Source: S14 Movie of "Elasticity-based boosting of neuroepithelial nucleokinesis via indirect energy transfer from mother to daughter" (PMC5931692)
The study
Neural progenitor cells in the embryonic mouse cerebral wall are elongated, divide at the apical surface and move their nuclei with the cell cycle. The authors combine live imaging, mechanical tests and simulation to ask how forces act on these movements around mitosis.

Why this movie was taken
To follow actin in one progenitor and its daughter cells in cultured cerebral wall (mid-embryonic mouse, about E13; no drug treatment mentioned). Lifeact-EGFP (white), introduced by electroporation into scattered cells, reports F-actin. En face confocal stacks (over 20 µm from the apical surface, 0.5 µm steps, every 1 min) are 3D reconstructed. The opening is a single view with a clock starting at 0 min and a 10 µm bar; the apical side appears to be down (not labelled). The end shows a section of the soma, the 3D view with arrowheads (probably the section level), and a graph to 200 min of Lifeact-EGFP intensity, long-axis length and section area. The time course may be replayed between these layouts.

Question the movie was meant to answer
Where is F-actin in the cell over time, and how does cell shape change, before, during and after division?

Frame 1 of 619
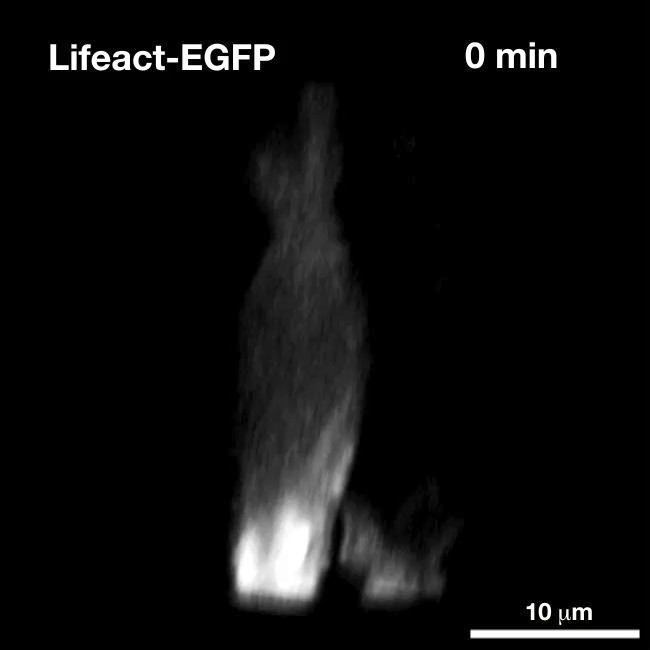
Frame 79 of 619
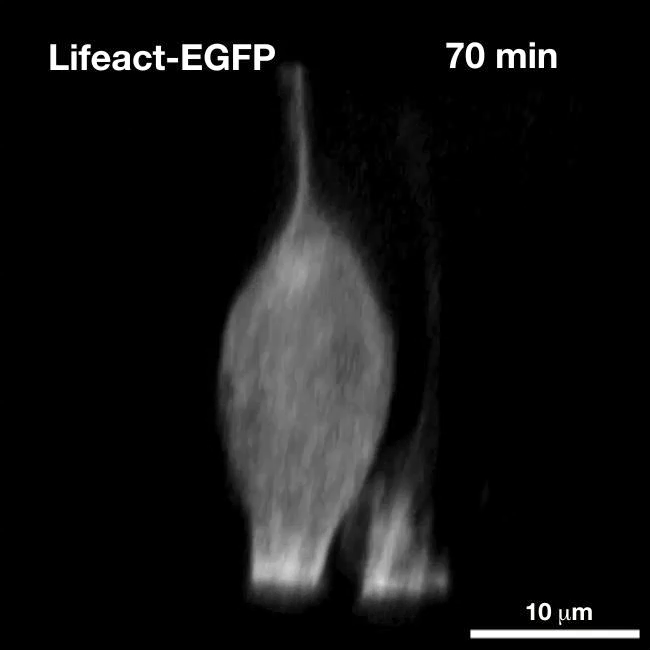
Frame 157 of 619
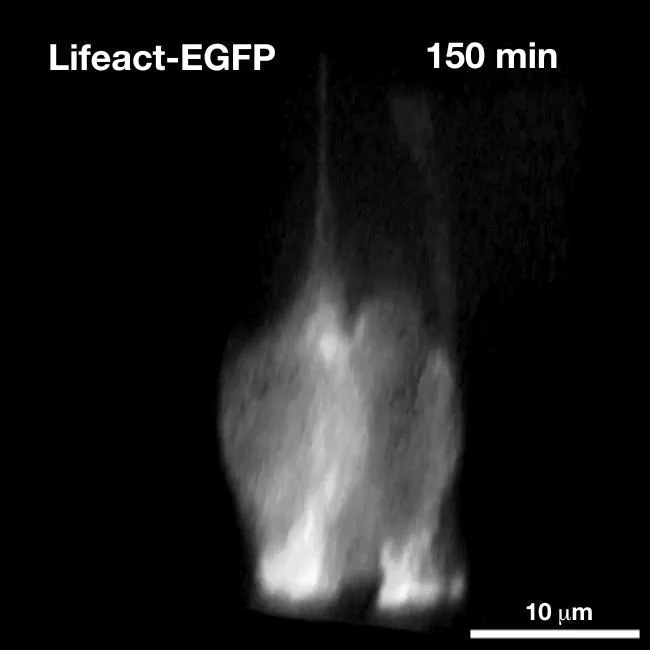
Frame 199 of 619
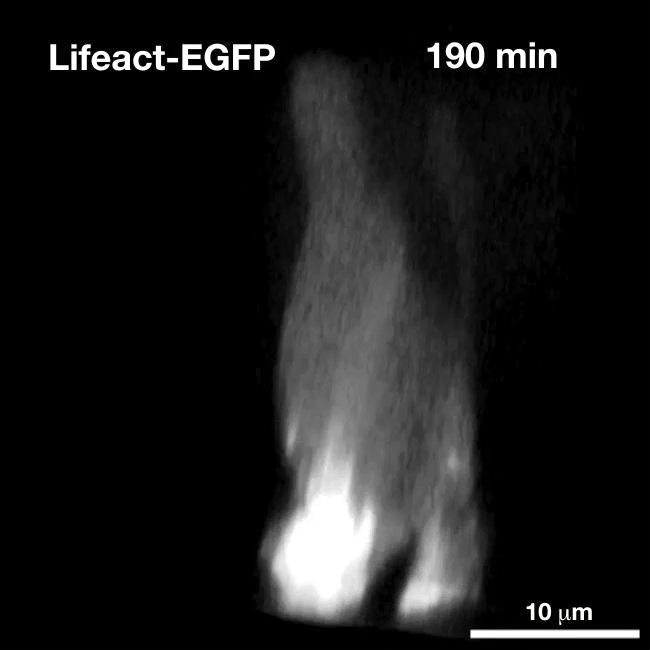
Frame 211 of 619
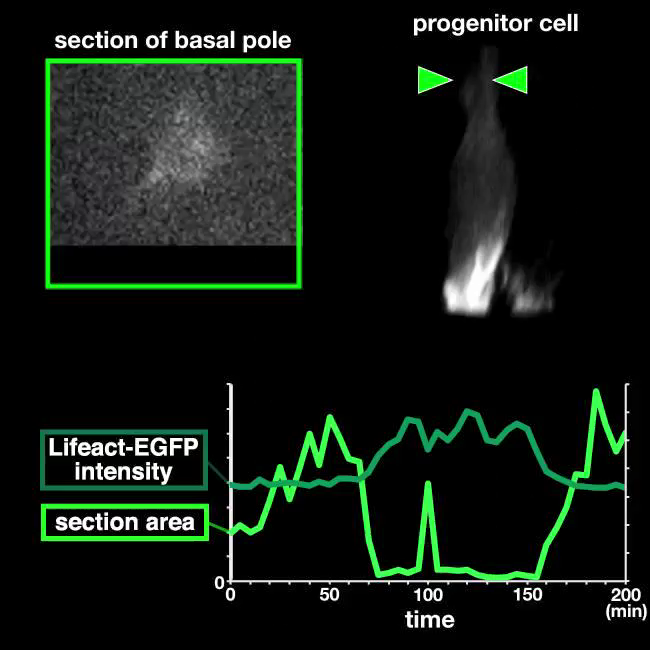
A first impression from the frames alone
A discrete F-actin focus appears basal to the endfoot just as the endfoot loses actin. Seen: at 50 min a compact bright spot, with a faint streak toward the endfoot, lies roughly 9 to 10 µm above the apical end (scale-bar estimate). A weaker spot is present at 30 min. By 70 min only a faint apicobasal streak remains while the whole soma brightens. The notes describe flank and soma brightening but not this focus. Known: in neuroepithelial cells the centrosome leaves the apical endfoot around G2/M, and centrosomes can nucleate actin. Inference: the spot could mark actin around a departing centrosome or resorbing cilium, or a cortical fragment shed from the endfoot, and so a local start to mitotic redistribution. A lateral protrusion seen face-on would look the same.

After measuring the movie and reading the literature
Brief actin spot is probably a surface protrusion
In one brain progenitor, shortly before it divides, a bright actin spot appears for a few minutes on the lower cell body, and the movie's own cross-sections suggest, without proving, that it lies at the cell surface like the other small protrusions this cell makes.

What could not be tested comes first. The original confocal stack at the height of the spot and a centrosome or cilium marker would decide the question; neither is available. Everything below concerns one event in one cell.

Before dividing, this progenitor carries most of its bright actin in its apical endfoot. A spot appears higher, on the lower soma: a faint streak at 50 min, compact at 52 min (10.1 µm up, 2.9 times the soma), elongated at 54 min (9.1 µm, 3.1 times), undetected at 56 min. So it lasts a few minutes, not from 30 to 70 min. The earlier weak spot is elsewhere on the cell. The endfoot falls from 135 to 75 grey levels between 48 and 70 min while the soma rises, but it had fluctuated before and is partly saturated. Coincidence is seen; a link is not.

The movie's horizontal sections help. At 48-54 min, four of four show a signal near the cell edge on the same side, a spike at 50 min and a very bright focus at 52 min, with nothing comparable in the core. Across 14 time points this signal follows the 3D brightness at 7-11.5 µm (rank correlation 0.63) and not at 13-16.5 µm (0.05), though one event dominates. Spots and spikes also come and go at five other places and times on this cell. A cortical protrusion seen face-on is the simplest reading, about 75%.

Several measurements count against certainty. The arrowheads place the section about 5 µm above the spot. At 54 min the spot is brightest in 3D but weak in the section. The focus is just inside the automatic outline, not outside it. No single view angle fits both the focus and the neighbouring cell. An edge position would also fit actin flowing from the endfoot. The centrosome idea has no direct support but is not excluded.

Repetition is barely testable: of the two other Lifeact cells, one starts too late and the other is dim; no detached focus was seen.

The paper's Fig 4C skips 50-54 min and neither text nor plots mention the spot. The paper does describe moving lamellipodia-like protrusions within 5 µm of the surface on non-M-phase cells, and a chick study found lateral protrusions with filopodia, including on mitotic cells. What remains new is only the height and timing of one spot. It is best filed as a probable further case of known protrusive activity.

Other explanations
Actin at a departing centrosome or resorbing cilium: about 10%. For: near G2/M, on the apical side of the soma. Against: brief, shifts apically from 10.1 to 9.1 µm over 2 min, section signal near the edge with no core focus. Not excluded, because the 10 µm plane is not shown for certain and there is no marker. Cortical fragment or flow from the endfoot: about 11%. For: the endfoot decline begins around then and a faint streak joins them; an edge position in section fits this as well as a protrusion. Against: similar spots at other times and sites; apical shift; transfer of material was not measured. Another labelled cell in front: about 3%; only a neighbour at the lower right of the section is seen. Rendering or noise: about 1%; the spot is present in two sampled frames, and the replay shows the same rendering so it is not an independent check.

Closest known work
PMC5931692 (source; passages and figures opened) is nearest: moving lamellipodia-like protrusions on mouse cortical progenitors, same tissue. Differs: within about 5 µm of the surface and on non-M-phase cells, shown with membrane labels in S10/S2J; here 9-10 µm up on a soma near G2/M, with Lifeact. PMC8995095 (opened, passages): actin-dependent lateral protrusions with filopodia on chick neuroepithelial endfeet, also in mitotic cells; differs in species and position. PMC6545563 (opened, passages): centrosomal actin rises at anaphase/mitotic exit in cultured cells; different stage and cell type. PMC5653239 and PMC2791877: abstracts only, not opened. What would be left as new: only the height and timing of one spot in one cell.

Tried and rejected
One lasting focus from 30 to 70 min: rejected, positions differ and there are gaps. Section diameter to fix section height: inconclusive, scale unknown. First radial measure was clipped at its inner bound and replaced. View rotation from the neighbour as independent landmark: no single angle fits focus and neighbour, and the neighbour is too faint in several frames. Peak detector on S15: too many surface ripples to count.

